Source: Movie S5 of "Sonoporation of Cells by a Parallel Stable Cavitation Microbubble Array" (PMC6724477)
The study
The authors build a PDMS-on-glass microfluidic channel with rectangular cavities in its sidewall. Each cavity holds an air microbubble about 40.8 µm across. A piezoelectric transducer drives the bubbles at 107 kHz, and the authors test how the oscillating bubbles affect suspended human breast cancer cells (MDA-MB-231) at different acoustic pressures.

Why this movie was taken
It shows the low-pressure condition, probably 7.4 kPa, the lowest setting used (the pressure is not printed in the frames). It appears to be a single greyscale bright-field view, with no fluorescent marker visible, of one sidewall cavity with its air bubble facing the channel and a cell beside it. The cells are unmodified, suspended in PBS, with no pumped flow. A text title is overlaid at the start. Scale bar 20 µm. Frame interval and playback speed are not stated.

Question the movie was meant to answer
How does a single cell next to a bubble behave when the bubble is driven at low acoustic pressure?

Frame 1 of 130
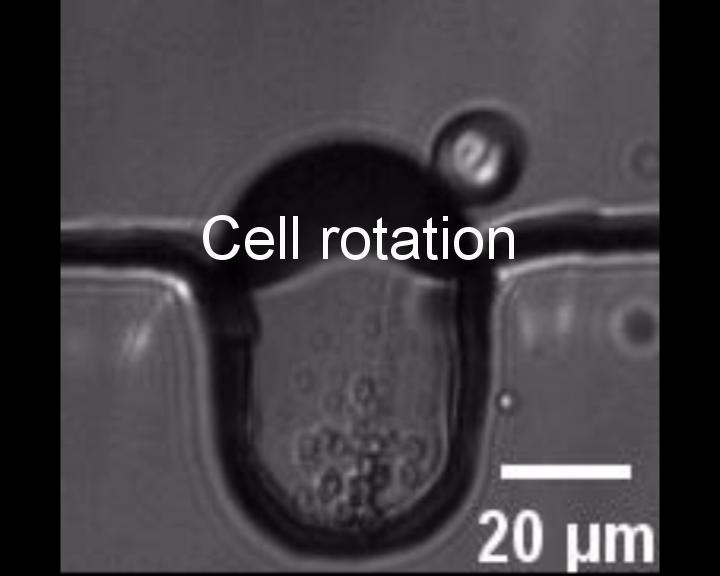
A single MDA-MB-231 breast cancer cell sits against the shoulder of an air microbubble trapped in a PDMS sidewall cavity. Detached from any substrate, the cell has rounded into a sphere about 15 µm across, the shape expected when cortical actomyosin tension is no longer opposed by spread adhesions. The bubble's gas-liquid interface, roughly 40 µm wide, bulges into the PBS-filled channel and looks dark because its curved surface refracts light away.

When sound at 107 kHz drives such a bubble, its interface oscillates and does two things to a nearby cell. Secondary radiation force generally draws in a cell denser than the medium, and steady microstreaming drags on its surface, applying shear and torque. In other work, strong shear of this kind stretches the membrane and opens pores. This movie asks what weak driving does, and its title points to rotation.

For now the cell has a smooth, round outline with no visible blebs or swelling, so nothing suggests gross damage, although bright field cannot report permeability. The uneven bright texture inside it, probably from organelles and lensing by the cell body, offers a landmark for following any spin. One frame cannot show whether the sound is already on or whether the cell is held by radiation force or simply resting there.

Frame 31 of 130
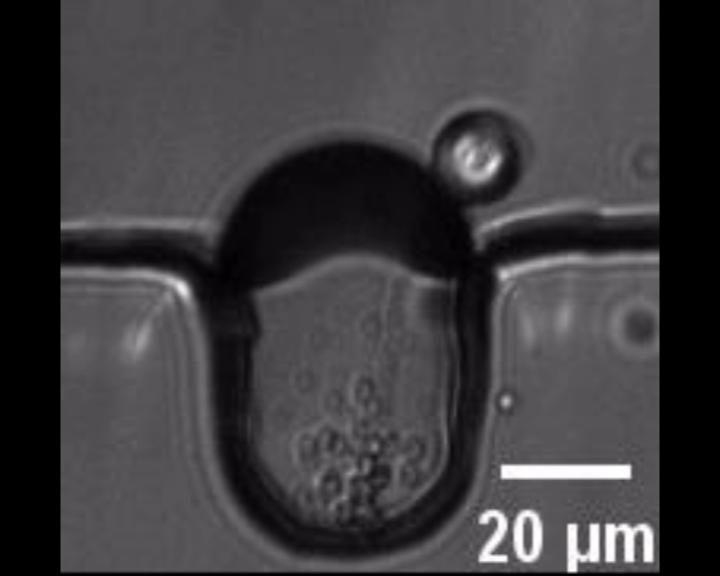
The cell has probably turned in place while staying against the bubble's shoulder. The opening view is held as a still under the title through frame 30, so this is one step of real motion, not a slow change over thirty frames. In that step its bright internal texture changes from a slanted, two-lobed pattern to a more compact, ring-like patch, while its outline stays round and the same size. A spin within the image plane would mostly swing the same pattern around. This change in form suggests that part of the rotation tips new organelles and cytoplasm into view, although two views cannot give the axis, direction or number of turns. A focus change is less likely because the cavity walls keep their sharpness.

Turning without leaving fits weak driving, in which radiation force probably holds the cell and microstreaming supplies torque. No bleb or lasting stretch is visible, so the cortex appears to withstand this load.

The bubble's outline is unchanged where the title did not cover it, so the gas shows no growth or slipping of its contact line.

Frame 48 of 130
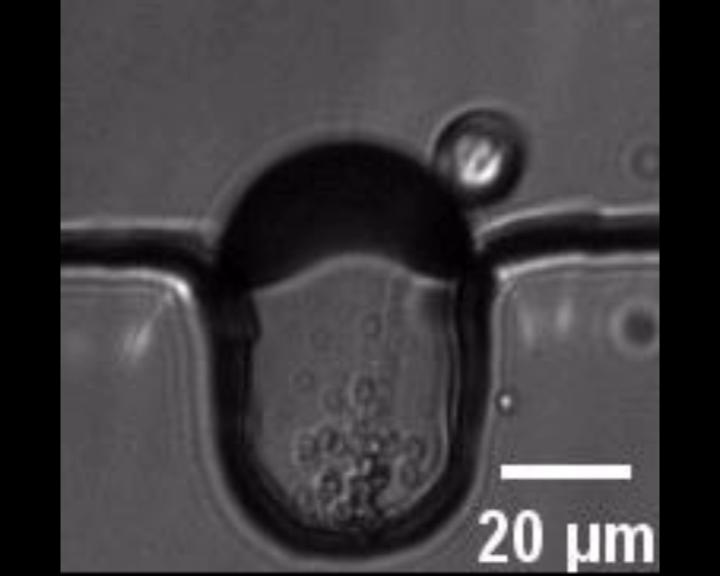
The cell keeps turning in place against the bubble, which strengthens the earlier reading of rotation. Its bright interior passes through rings, stripes and a slanted two-lobed patch, while the fixed texture in the cavity stays the same, so a focus drift is unlikely. The patterns change form as well as angle, so some of the turning is probably out of the image plane. They change too much between views to give a direction or rate.

The cell's centre hardly moves, suggesting that attraction toward the bubble, and perhaps contact with it, balances the streaming drag while uneven shear across the cell supplies torque. Spinning probably spares the membrane: a freely turning sphere moves partly with the flow, and each patch of cortex is loaded only briefly before the next takes its place. The outline stays round without blebs. Circulation of the contents inside a stationary cortex cannot be excluded, but the crosslinked cytoskeleton makes whole-cell rotation likelier.

The bubble's outline is steady, so there is no visible gas growth over this interval.

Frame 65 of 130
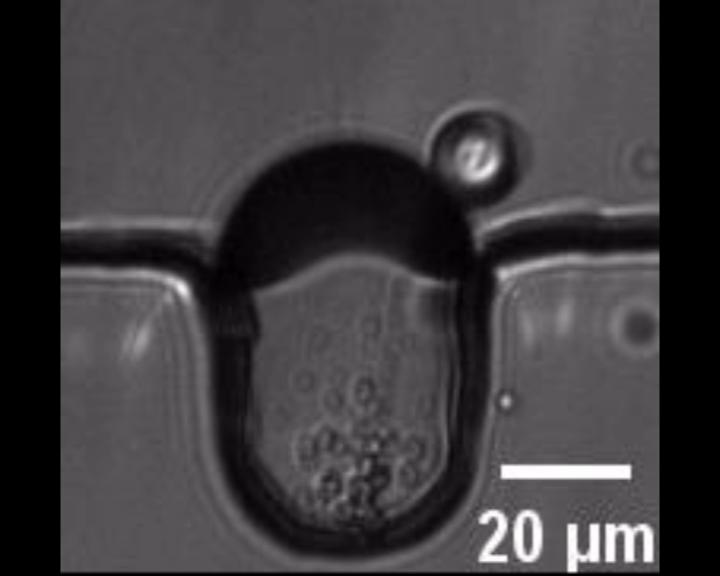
The cell keeps turning at the bubble's shoulder, so the weak streaming appears to deliver steady torque rather than a single push. Its interior passes from a slanted two-lobed pattern through a rounder, more even patch, a small ring and paired lobes, then back to a slanted pattern. That return could mean repeated turns, but similar views can arise from different orientations, so it does not give a period.

The bright patch stays near the cell's centre while its details change. The patch is therefore probably light focused by the rounded, protein-rich cell body, and the shifting detail within it comes from organelles carried round.

The cell is probably not a perfect sphere. At frame 52 its channel-facing side is briefly drawn out into a blunt, grey corner, and it is nearly round again soon after. Such a quick reversal fits an uneven side passing by better than a growing bleb, though brief elastic stretching could look similar.

The cell otherwise keeps its size and strong refractive contrast, which argues against gross swelling or loss of cytoplasm, though small or quickly resealed pores would be invisible here. Its position shifts by only about half a micrometre, within a slight wobble, so the hold at the bubble persists.

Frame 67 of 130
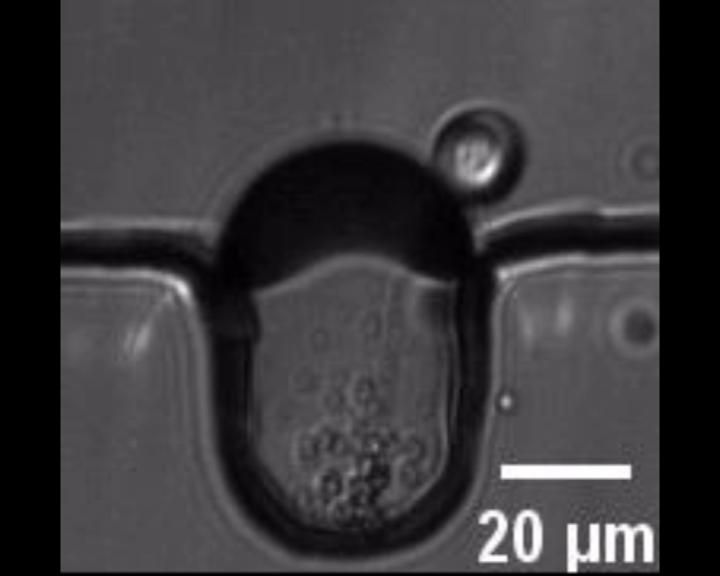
The cell is still being turned against the bubble, and this short interval shows three successive views. Its slanted two-lobed interior gives way to a small ring with a bright crescent, then to a broader, grainy patch that keeps the crescent on the side facing down the bubble's flank. The crescent lay on that side in nearly every earlier view too, so it is probably light focused by the cell body, and its persistence does not show that the turning is smooth. The changing grain is the better sign that organelles are being carried round.

The rim changes too: a clear grey band appears inside the dark edge on the channel-facing side. The cell is probably not optically symmetric, perhaps because an off-centre nucleus or uneven cytoplasm rotates past. A small shift in the cell's height could also contribute, since the bubble and cavity keep their focus. The soft halo also looks weaker, but the whole field dims slightly in this view, so that carries little weight.

The cell's centre moves by roughly half a micrometre or less, no more than the earlier wobble, and no bleb appears, so the cell remains held without visible damage.

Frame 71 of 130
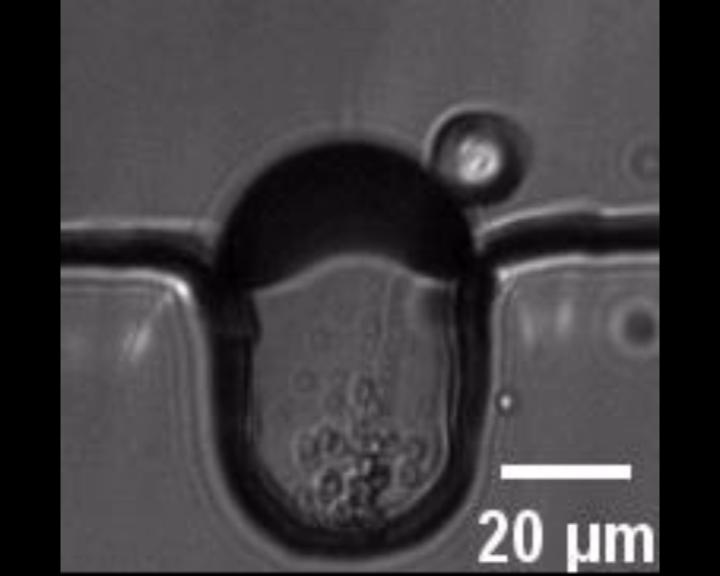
The cell appears to be turning repeatedly under the streaming torque, and this interval gives the best evidence so far. The grainy patch with its outer crescent and grey band inside the rim gives way to a rounder patch and then a bright, notched one. The crescent and band then return together, and the rounder patch with a soft channel-side rim follows again, somewhat altered. A similar band was also present three frames before this interval's first view, so the near repeat after about three frames suggests a cycle. Faster turning sampled at the same phase would look alike, so the true period remains unknown.

The recurrence favours whole-cell rotation: the cytoskeleton probably carries nucleus and organelles round as one body, whereas churning cytoplasm would be less likely to restore the same view. The fine grain repeats only loosely, so the axis may wander. The slight wobble could come from imperfect roundness or uneven contents.

The cell stays held and round, without visible blebs or swelling.

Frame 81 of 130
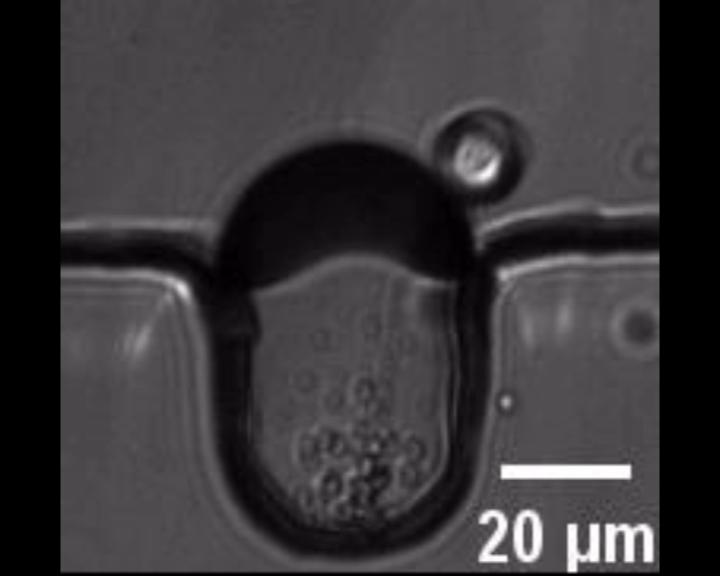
The streaming torque keeps turning the cell in place, and its contents seem to travel round largely as a unit. A compact patch gives way to one with a bright crescent facing down the bubble's flank, then to a brighter, notched patch. Four frames apart, at 76 and 80, the cell shows nearly the same interior and the same rim, which is hard to explain if the contents churn independently of the cortex.

The rhythm of the views also changes. The grey band inside the channel-facing rim had come round about every three frames. From about frame 73 it is brighter in every second view, apart from some uneven steps. The spin may have changed speed, or its axis may have tipped. With so few views per cycle, the change in rhythm cannot show whether the cell sped up or slowed down.

The cell's centre stays within its earlier small wobble and the bubble's outline is steady, so the hold persists. The cell remains round and refractile with no visible bleb, suggesting that its actin cortex continues to bear this cyclic shear without gross damage.

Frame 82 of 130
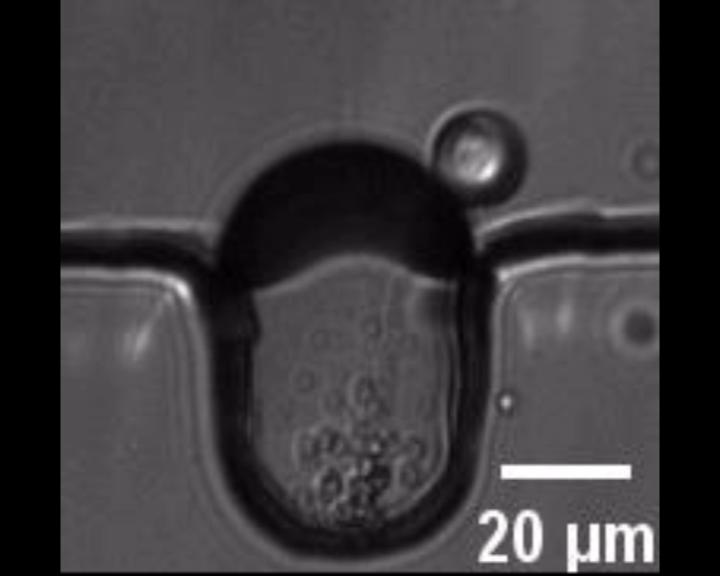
The cell takes another step of its turn while staying held against the bubble, and both its interior and its edge change. The bright crescent narrows slightly and still faces down the bubble's flank, while the rest of the patch becomes more even and a little dimmer. The distinct grey band inside the channel-facing rim weakens and merges with the patch, and the inside of the rim nearer the bubble's crest lightens and sharpens.

The two sides change in opposite senses, as they would if an off-centre nucleus or a thicker region of cytoplasm were carried round with the cortex. Bright field cannot identify it. A slight tilt, or a rise or fall of the cell as it wobbles, could shade the sides in the same way, since the bubble and cavity keep their focus. One step does not give the direction of spin. The cell's diameter and round outline hold, with no bleb visible.

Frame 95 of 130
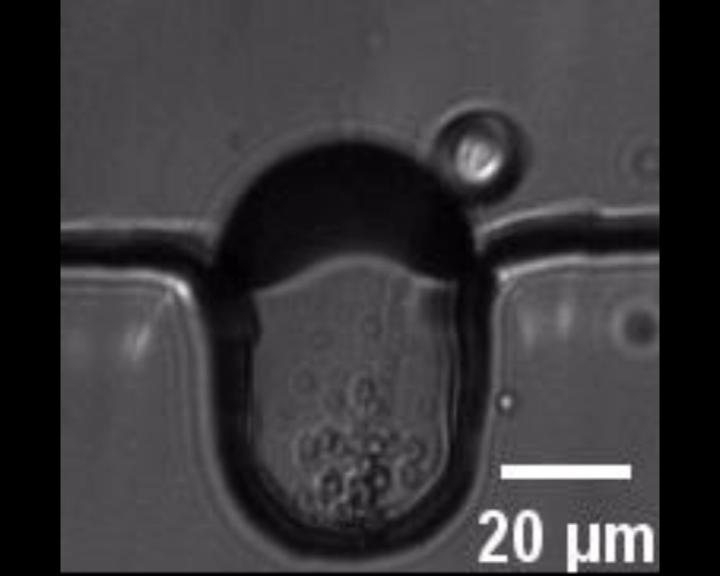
The cell continues to turn while held against the bubble, and its views now alternate. In every second frame a grey band lies clearly inside the channel-facing rim, usually with a stronger crescent, and in the frames between the band fades. This holds through the interval and ends at frame 95 with slanted stripes, a crescent and a distinct band. A spin or wobble sampled about twice per cycle would do this, and so would a faster spin, so the true rate stays unknown. The band tends to brighten with the crescent, which suggests that one turning body sets both.

The crescent almost always lies on the side facing down the bubble's flank. A structure carried round would usually show up at other positions, so part of the crescent is probably light focused by the cell body, brightened when certain contents pass. The finer specks and stripes are better signs of turning.

The outline is not constant. The channel-facing side looks flattened or angular, with a broad grey zone, at frames 84, 90 and 94, and recovers in between. A slightly uneven cell carried round fits these reversals better than blebbing. The cell's mean size and position barely change, although small pores would still go unseen.

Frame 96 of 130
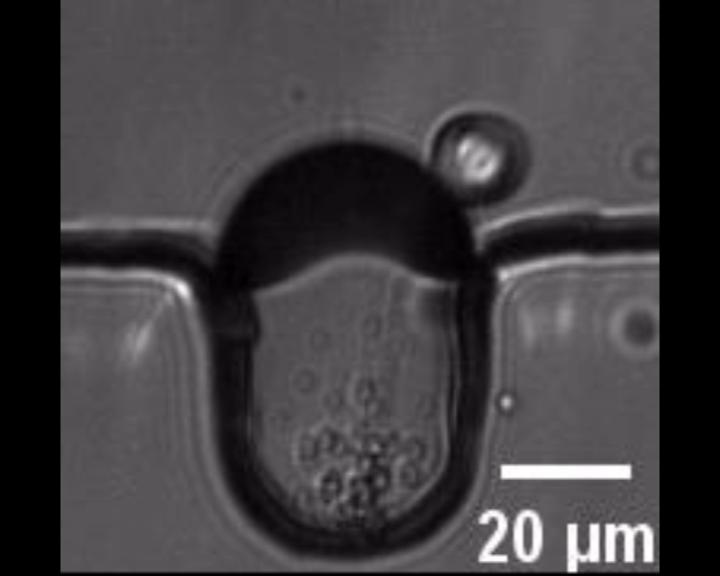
The cell takes another step of its turn while staying held at the bubble's shoulder, and the alternation continues. Slanted stripes with a bright crescent are replaced by a lobed patch around a small dark spot, probably as a different set of organelles comes round. The crescent weakens and the grey band on the channel-facing side fades with it, while a greyer zone appears inside a sharper rim on the side nearer the bubble's crest. One side lightening as the other darkens fits an off-centre nucleus or thicker cytoplasm swinging past, although a rocking tilt would look alike.

The cell looks very slightly wider, with a pale grey margin toward the channel. Its clearer rim and this margin account for the width better than swelling does. A small tilt, or a rise or fall as it wobbles, could contribute while the bubble and cavity stay in focus. The cell's centre shifts by less than about half a micrometre, and no bleb appears, so the hold persists and the cortex still shows no gross failure.

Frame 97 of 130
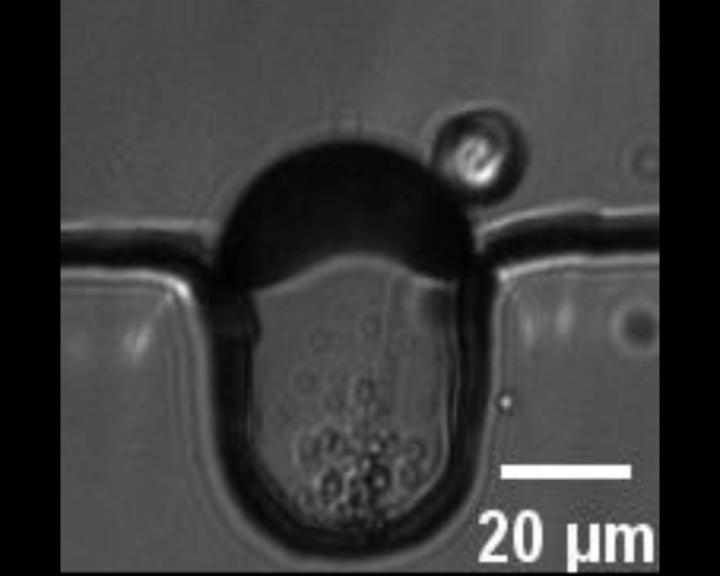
The cell swings round again while staying held at the bubble's shoulder, and its grey peripheral band returns to the channel-facing side. In the previous view the greyer zone lay inside the rim nearer the bubble's crest. Now that rim is dark, and the band is about as strong on the channel-facing side. An off-centre nucleus or thicker cytoplasm carried round by the streaming torque could do this, although a change in tilt could shade the two sides in the same way. One step gives neither direction nor angle.

The lobed interior becomes slanted, curled stripes with a bright crescent. Crescent and band are both back as they were two frames ago, but the finer stripes do not match that view, so the cell has not simply returned to the same orientation. The crescent is in its usual place, which again suggests light focused by the cell body.

The cell's slight widening has reversed, supporting an optical cause rather than swelling. Its centre moves by less than half a micrometre and no bleb is visible, so the hold persists without gross cortical damage.

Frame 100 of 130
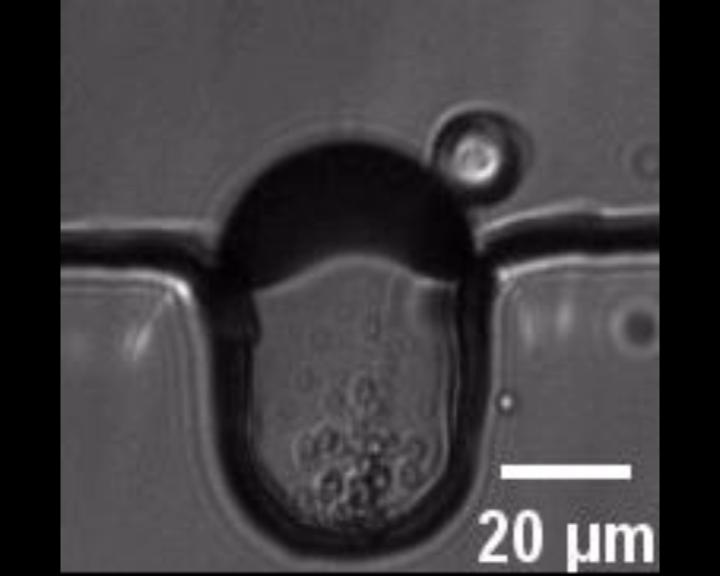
The cell keeps spinning under the streaming torque, and over this stretch its views nearly alternate. The slanted stripes with a crescent give way to a rounder, ring-like patch, then a speckled patch with the crescent set off by a dark notch, then a round patch again. The crescent also came and went in alternate views just before this. A spin or wobble sampled about twice per cycle could produce this, but so could a faster spin. The repeats are inexact, perhaps because the phase slips or the axis drifts, and the three-frame spacing seen earlier does not recur.

The rim changes in step: the channel-side grey band accompanies the crescent, while a sharper halo toward the bubble's crest accompanies the round patch. An off-centre nucleus or slight asymmetry probably makes the cell tilt as it turns, though a small change in height could also contribute.

The cell stays held, round and bleb-free, with its centre moving by about half a micrometre at most, so this cyclic loading still causes no visible cortical failure.

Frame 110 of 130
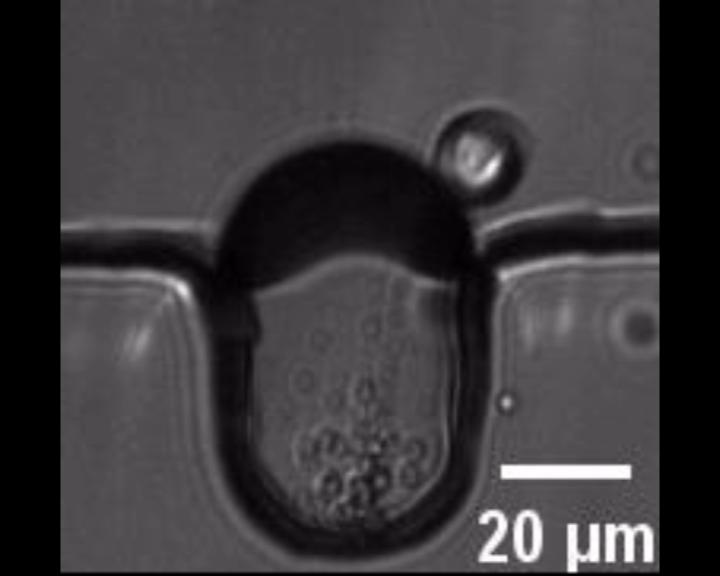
The streaming torque keeps turning the cell at the bubble's shoulder, and the near-alternation continues through this interval. The ring-like patch gives way to speckled, lobed and crescent-edged views, ending with a narrow, intense crescent, but views two frames apart resemble each other while successive views look opposed. The grey band inside the channel-facing rim follows the same beat, clearer in one frame and weaker in the next, though the contrast varies. Sampling about twice per cycle explains this most simply, with a wandering axis or slightly uneven speed blurring the repeats. The fixed cavity texture does not alternate, so the beat belongs to the cell.

At the end the crescent is strong while the band is weak, so the two need not always coincide. The crescent keeps returning on the side facing down the bubble's flank toward the channel wall. Focusing by the cell body still explains this best, although a structure near the spin axis could also stay there.

The cell's centre and diameter barely change and no bleb appears, so attraction still balances drag and the cortex keeps the cell round under repeated loading.

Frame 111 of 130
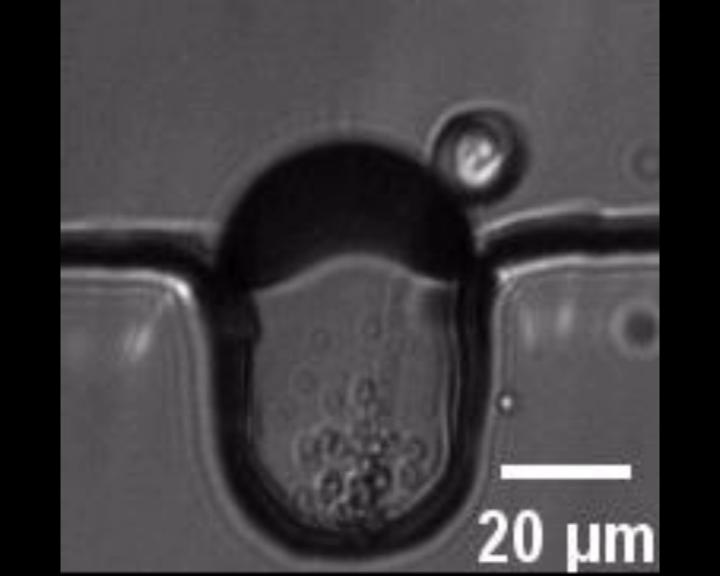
The streaming torque turns the cell another step at the bubble's shoulder, bringing a different set of contents into view. A bright spot appears on the channel side of the patch, and a curved dark notch now separates it from the crescent. The crescent broadens but stays facing down the bubble's flank. Contents changing around a crescent that keeps its place fits organelles being carried through light focused by the cell body, although a structure near the spin axis could also stay put.

A grey band reappears inside the channel-facing rim, and the halo toward the bubble's crest sharpens. An off-centre nucleus or thicker cytoplasm coming round could do this, as could a slight tilt or rise of the cell, since the bubble and cavity keep their focus. One step gives no direction or rate.

The cell's centre shifts by only about half a micrometre, within its usual wobble. Its diameter holds and no bleb appears, so it remains trapped without visible cortical failure.

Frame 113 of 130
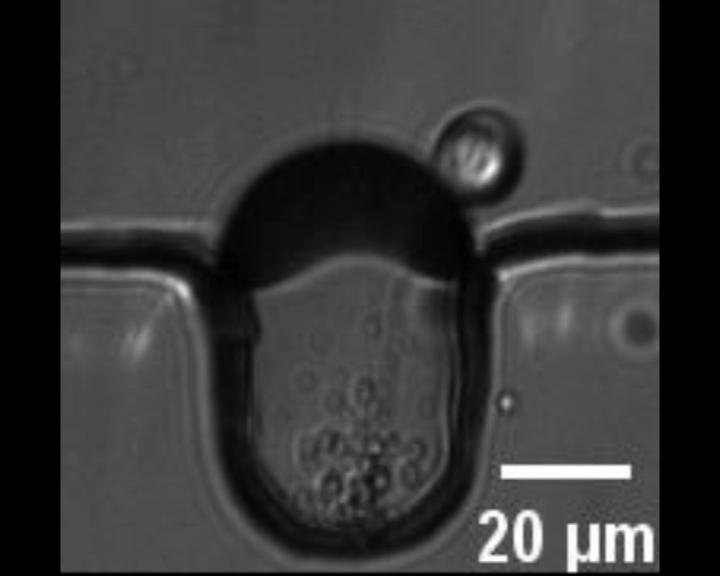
The bubble's streaming still turns the cell at its shoulder, and the cell's shaded edge region appears to swap sides and back. The grey band starts inside the channel-facing rim, then lies inside the rim nearer the bubble's crest, and in the last view is again clear on the channel-facing side. An off-centre nucleus or thicker cytoplasm swinging round could produce this, and similar side switches appeared earlier, but a rocking tilt would look alike. The swap keeps the two-frame beat seen before, although so few views per cycle cannot give a direction or true period.

The interior passes from a notched patch to a small ring, then to stripes beside a very bright crescent, probably as different organelles cross the light focused by the cell body. The crescent again faces down the bubble's flank, so it remains a poor marker of angle.

The cell's outline stays round and its centre shifts by no more than its usual wobble. The whole field is slightly darker in the last view, so the weaker halo and slightly narrower look there are not evidence of shrinkage, and no bleb appears.

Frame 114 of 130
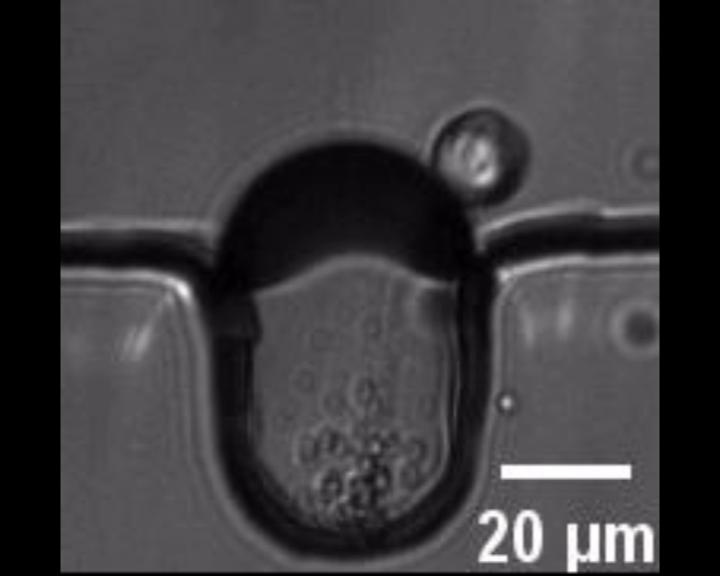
The streaming torque turns the cell another step, and this view shows again that it is probably not a perfect sphere. The side facing away from the bubble bulges outward by roughly half a micrometre and looks faintly angular, while the edge against the bubble stays put. A broad grey zone replaces the dark rim there, and the bright patch sits slightly closer to the bubble.

Inside, stripes and an intense crescent become a dimmer, lobed patch around a small dark spot. This interior closely matches the one at frame 90, and the grey, extended channel-facing side is much the same too. The return of inside and edge together suggests that the cell came back to nearly the same orientation, with nucleus, organelles and cortex carried as one body. The match makes swelling or a new bleb unlikely, since the cell was round many times in between. Tilt or a small rise of the cell could still contribute, as the bubble and cavity keep their focus.

The cell remains held at the bubble without a distinct membrane protrusion.

